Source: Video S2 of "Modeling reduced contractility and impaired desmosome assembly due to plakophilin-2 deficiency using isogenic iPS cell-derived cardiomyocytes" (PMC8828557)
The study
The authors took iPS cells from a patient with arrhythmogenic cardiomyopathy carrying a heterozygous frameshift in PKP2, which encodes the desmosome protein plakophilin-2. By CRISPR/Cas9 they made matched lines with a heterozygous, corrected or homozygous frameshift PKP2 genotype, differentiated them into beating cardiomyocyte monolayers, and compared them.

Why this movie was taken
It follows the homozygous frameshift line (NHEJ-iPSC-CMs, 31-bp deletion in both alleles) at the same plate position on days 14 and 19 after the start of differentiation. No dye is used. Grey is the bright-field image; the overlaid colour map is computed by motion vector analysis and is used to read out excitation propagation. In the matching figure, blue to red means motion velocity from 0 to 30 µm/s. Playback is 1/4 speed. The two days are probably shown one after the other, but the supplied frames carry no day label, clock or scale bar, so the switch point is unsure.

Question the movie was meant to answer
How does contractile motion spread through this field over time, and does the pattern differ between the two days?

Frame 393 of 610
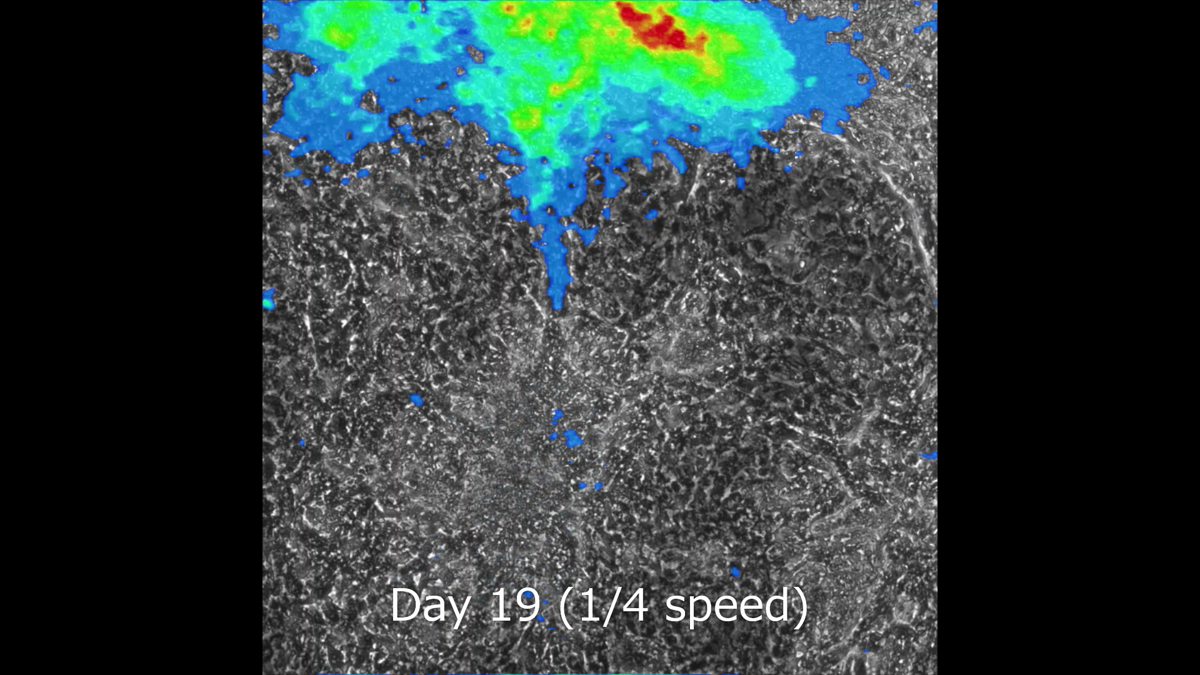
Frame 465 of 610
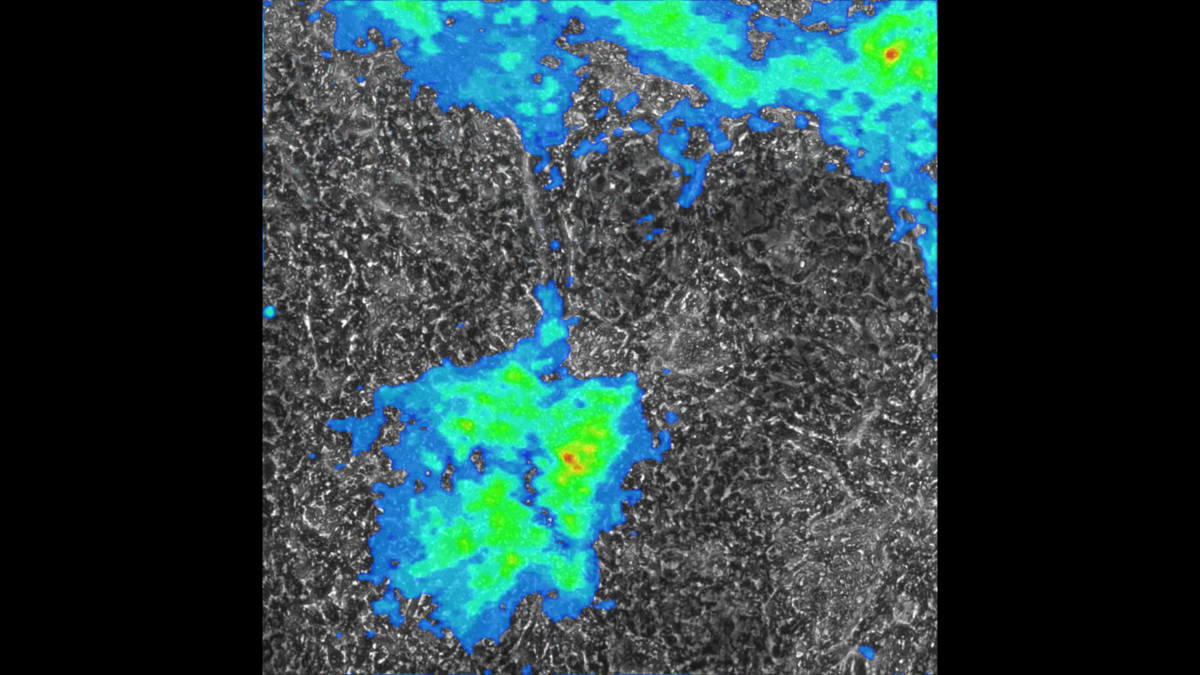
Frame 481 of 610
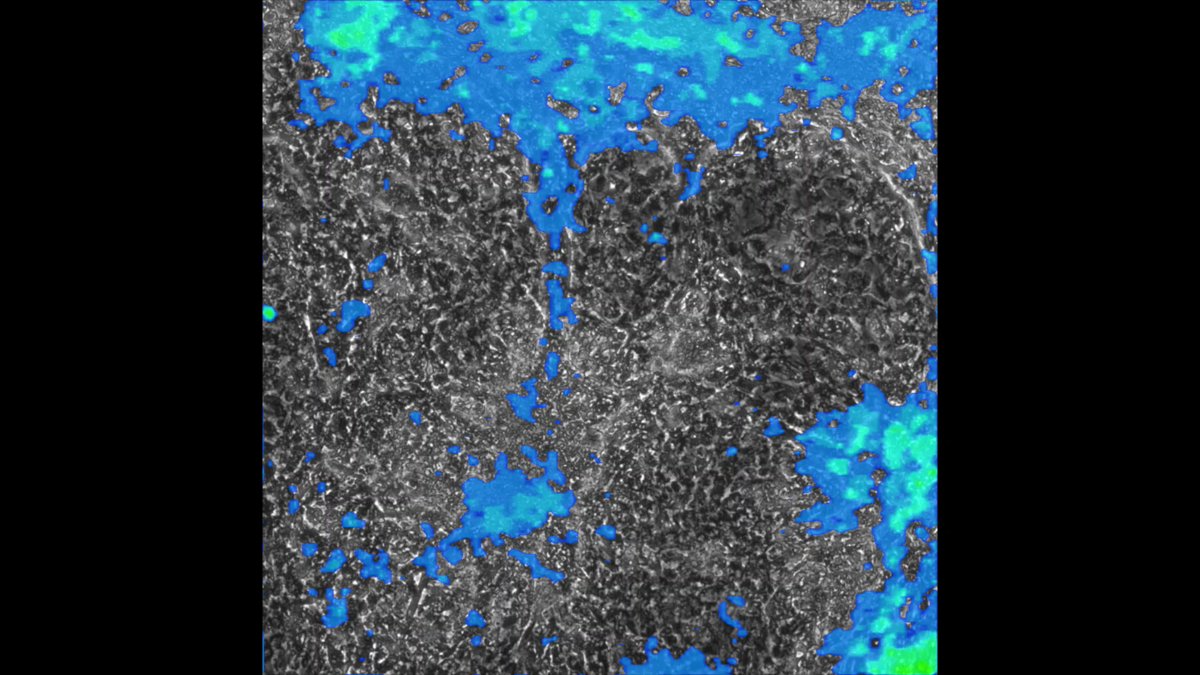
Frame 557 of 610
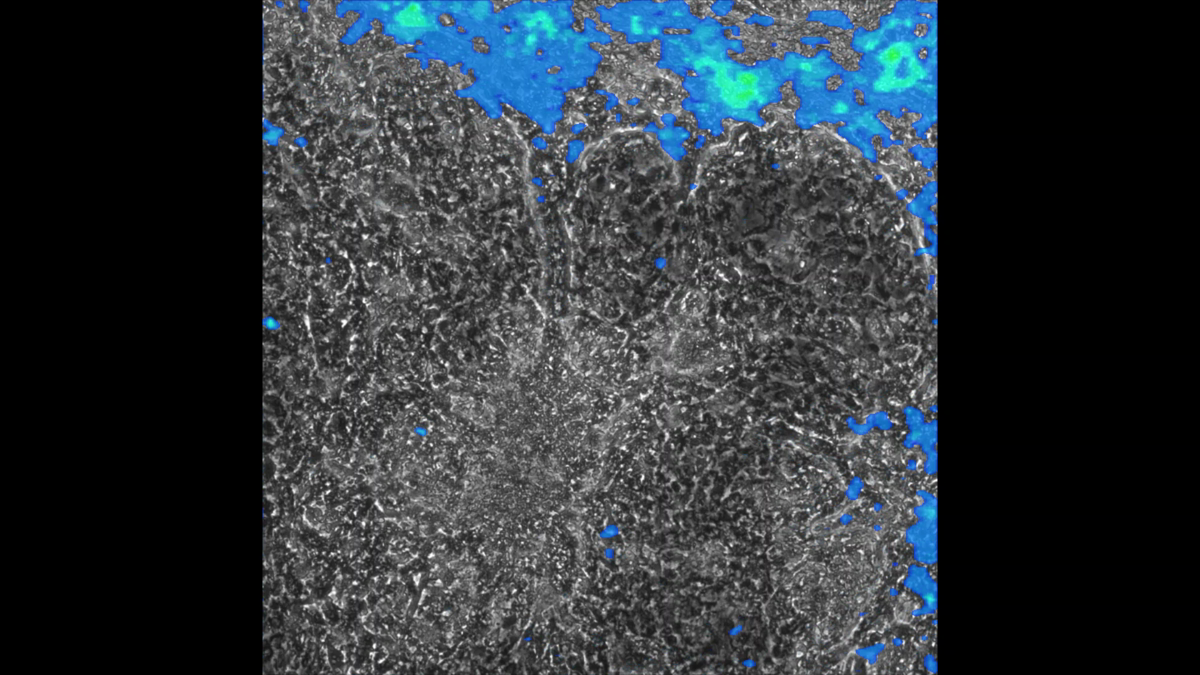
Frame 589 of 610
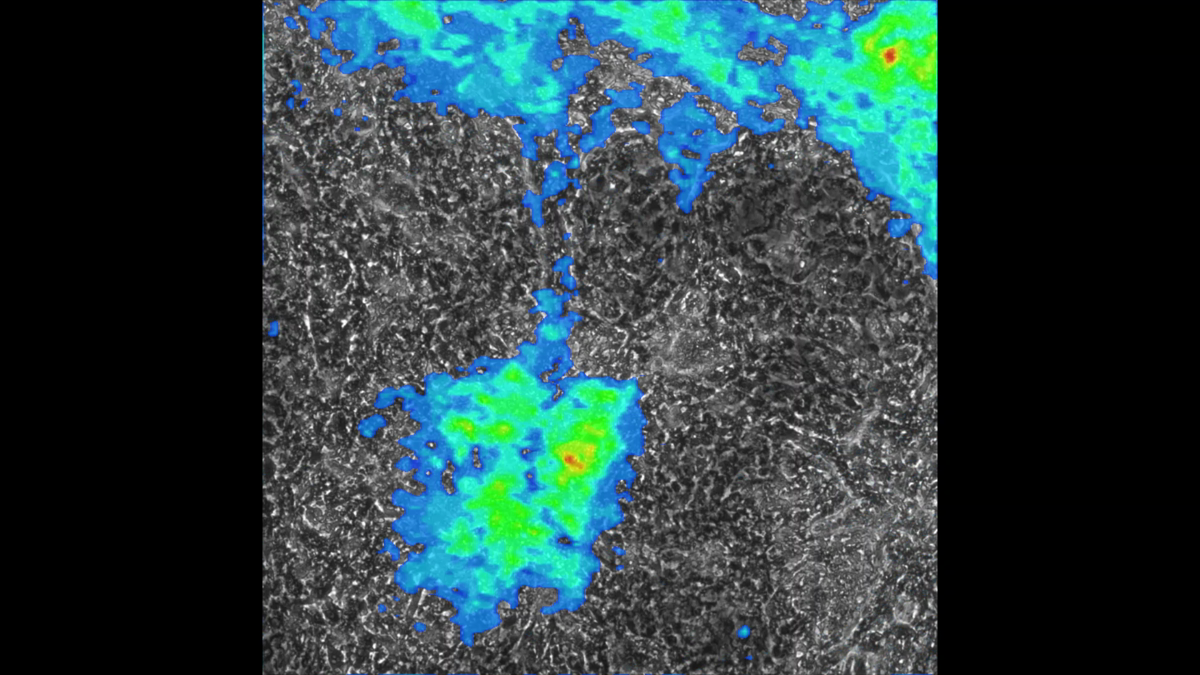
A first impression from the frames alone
On missed beats the far end of the strand moves faster than the strand above it, so the front may die at the exit. Seen: at frames 400 and 522 a small faster spot sits at the lower end of the strand while the patch is still, and at 539 a small area there moves with little motion in the strand above. Known: simple passive pull should usually weaken with distance from the band. Inference: the strand myocytes may contract down to the opening, where their current then fails to charge the wide patch. This would place the block at the exit rather than at the strand's mouth. Looser attachment of the strand end could also produce a local maximum.

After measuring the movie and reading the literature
Failed beats may die at strand's exit
In one field of heart cells lacking plakophilin-2, on both failed beats seen, the far end of a narrow muscle bridge moved more than its middle and let go early while the patch beyond stayed still, which suggests, without electrical proof, that the beat was lost where the bridge opens out.

No electrical or calcium signal exists here, so what follows about activation is inference from motion, in one field with two missed beats.

On day 19 the band beats regularly but the patch beyond a narrow strand follows every second beat; the authors report this 2:1 block. The question was whether, on missed beats, the strand's far end moves more than the strand above it, so that the block sits at the exit.

The observation holds in 2 of 2 missed beats. In the authors' colour map the lower end moves about four times as fast as the mid strand, and over twice as fast as in the three conducted beats, while the upper strand is similar on all. My own displacement fit shows tissue moving toward the band, with a dip mid-strand, a second maximum above the exit and a smooth fall to zero inside the still patch. Resting frames give zero.

The inferred shortening is modest. A paired test gives 0.25-0.45 µm, 1.7-3.2 standard errors depending on window; conducted beats show a weaker step of the same sign. Part may therefore be a fixed feature of the strand.

Timing adds support. By speed map the lower end contracts slightly later and relaxes about 5-6 file frames earlier than the upper strand in both missed beats. In beat 4 my fit shows the exit losing about two thirds of its displacement while the mid strand stays nearly held; in beat 2 only the patch edge could be followed. A towed end should not let go before its driver. Against this, the lower end also relaxes slightly early on the two conducted beats measured, though the patch confounds these. Frame 539 is relaxation, not a front.

I favour contraction down to the exit with failure within roughly 90 µm beyond (about 60%). Passive towing with uneven attachment or overlapping layers remains a real rival (about 28%).

Cause is untested. The patch's contraction-relaxation interval grew from 22.5 to 37.5 file frames between days while the band's did not, and on both missed beats the impulse arrives just after the patch relaxes. Slow recovery, current-load mismatch or both could explain the alternation.

Fig 2D pictures the spot without comment; Fig 6E shows no strand series. Exit block is classical, and 2:1 block is mapped in patterned iPSC sheets. What is left as new is a mechanical localisation in one PKP2-null self-formed strand.

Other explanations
1. Passive towing with uneven attachment, or a stiff deep cable under a stiller mid-strand layer: about 28%. For: two-lobed pattern on all 5 beats; lower-minus-mid step weak. Against: exit returns before the upper strand; one fixed attenuation does not fit both missed (y240 -0.28 to -0.38) and conducted (y240 near 0 to -0.15) profiles well.
2. Colour-map or tracking artefact: about 7%. Against: two methods agree on direction, rest-rest is zero.
3. Block at or just inside the strand's mouth: about 5%; it would need passive towing below. Against: same upper-strand motion on all beats.
CAUSE, separate from site and untested: slow recovery of the patch versus source-sink load. Patch contraction-to-relaxation interval 22.4-22.6 file frames on day 14 (3 beats) and 37.4-37.5 on day 19 (2 beats); band 31.3 (1 beat) and 28.4-29.2 (4 beats). On 2 of 2 missed beats the patch finishes relaxing (389-391, 513-515) just before the strand end moves (397-401, 521-525). This fits slow recovery, but the longer interval may partly follow from the doubled patch cycle.

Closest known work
Nearest: PMC6610482 (passages opened): human iPSC atrial-like sheets with a narrow isthmus opening to a wide area; faster pacing gives 2:1 and regional block, rather distal from the interface with cardiomyocytes alone, close to it with fibroblasts; source-sink mismatch and refractory dispersion discussed. Same: iPSC, narrow-to-wide, 2:1. Differs: optical action potentials, pacing, designed geometry, no PKP2.
PMC4201087 (passages opened): review showing Rohr 1997, block in the strand before bulk tissue, and PKP2 silencing lowering Na current. Rat, voltage maps.
PMC4217357 (passages opened): source-sink review.
PMC10932571 (passages opened): PKP2-null dogbone iPSC tissues, slower conduction, no functional sodium current; exit block not seen in passages read.
PMC8828557: source, 2:1 block only.
Left as new: a motion-only localisation near the exit of a self-formed PKP2-null strand, n=2 missed beats.

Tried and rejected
Cross-correlation through the overlay: noisy in the band; replaced by a fit on uncoloured pixels. Rest reference just before missed beats (patch still relaxing): exaggerates lower-end displacement by about 0.05-0.15 px; full-rest references used. Frame 539 as an arriving front: rejected, relaxation. Paired lower-minus-mid test: weaker than the point profile suggested; claim lowered. Release of the lower end in bright field: colour hides it at the key frames; exit and edge used instead. Displacement on day 14: not done, colour covers much of the field. Front velocity in the strand: not resolvable at 50 ms. Other movies: no comparable field.

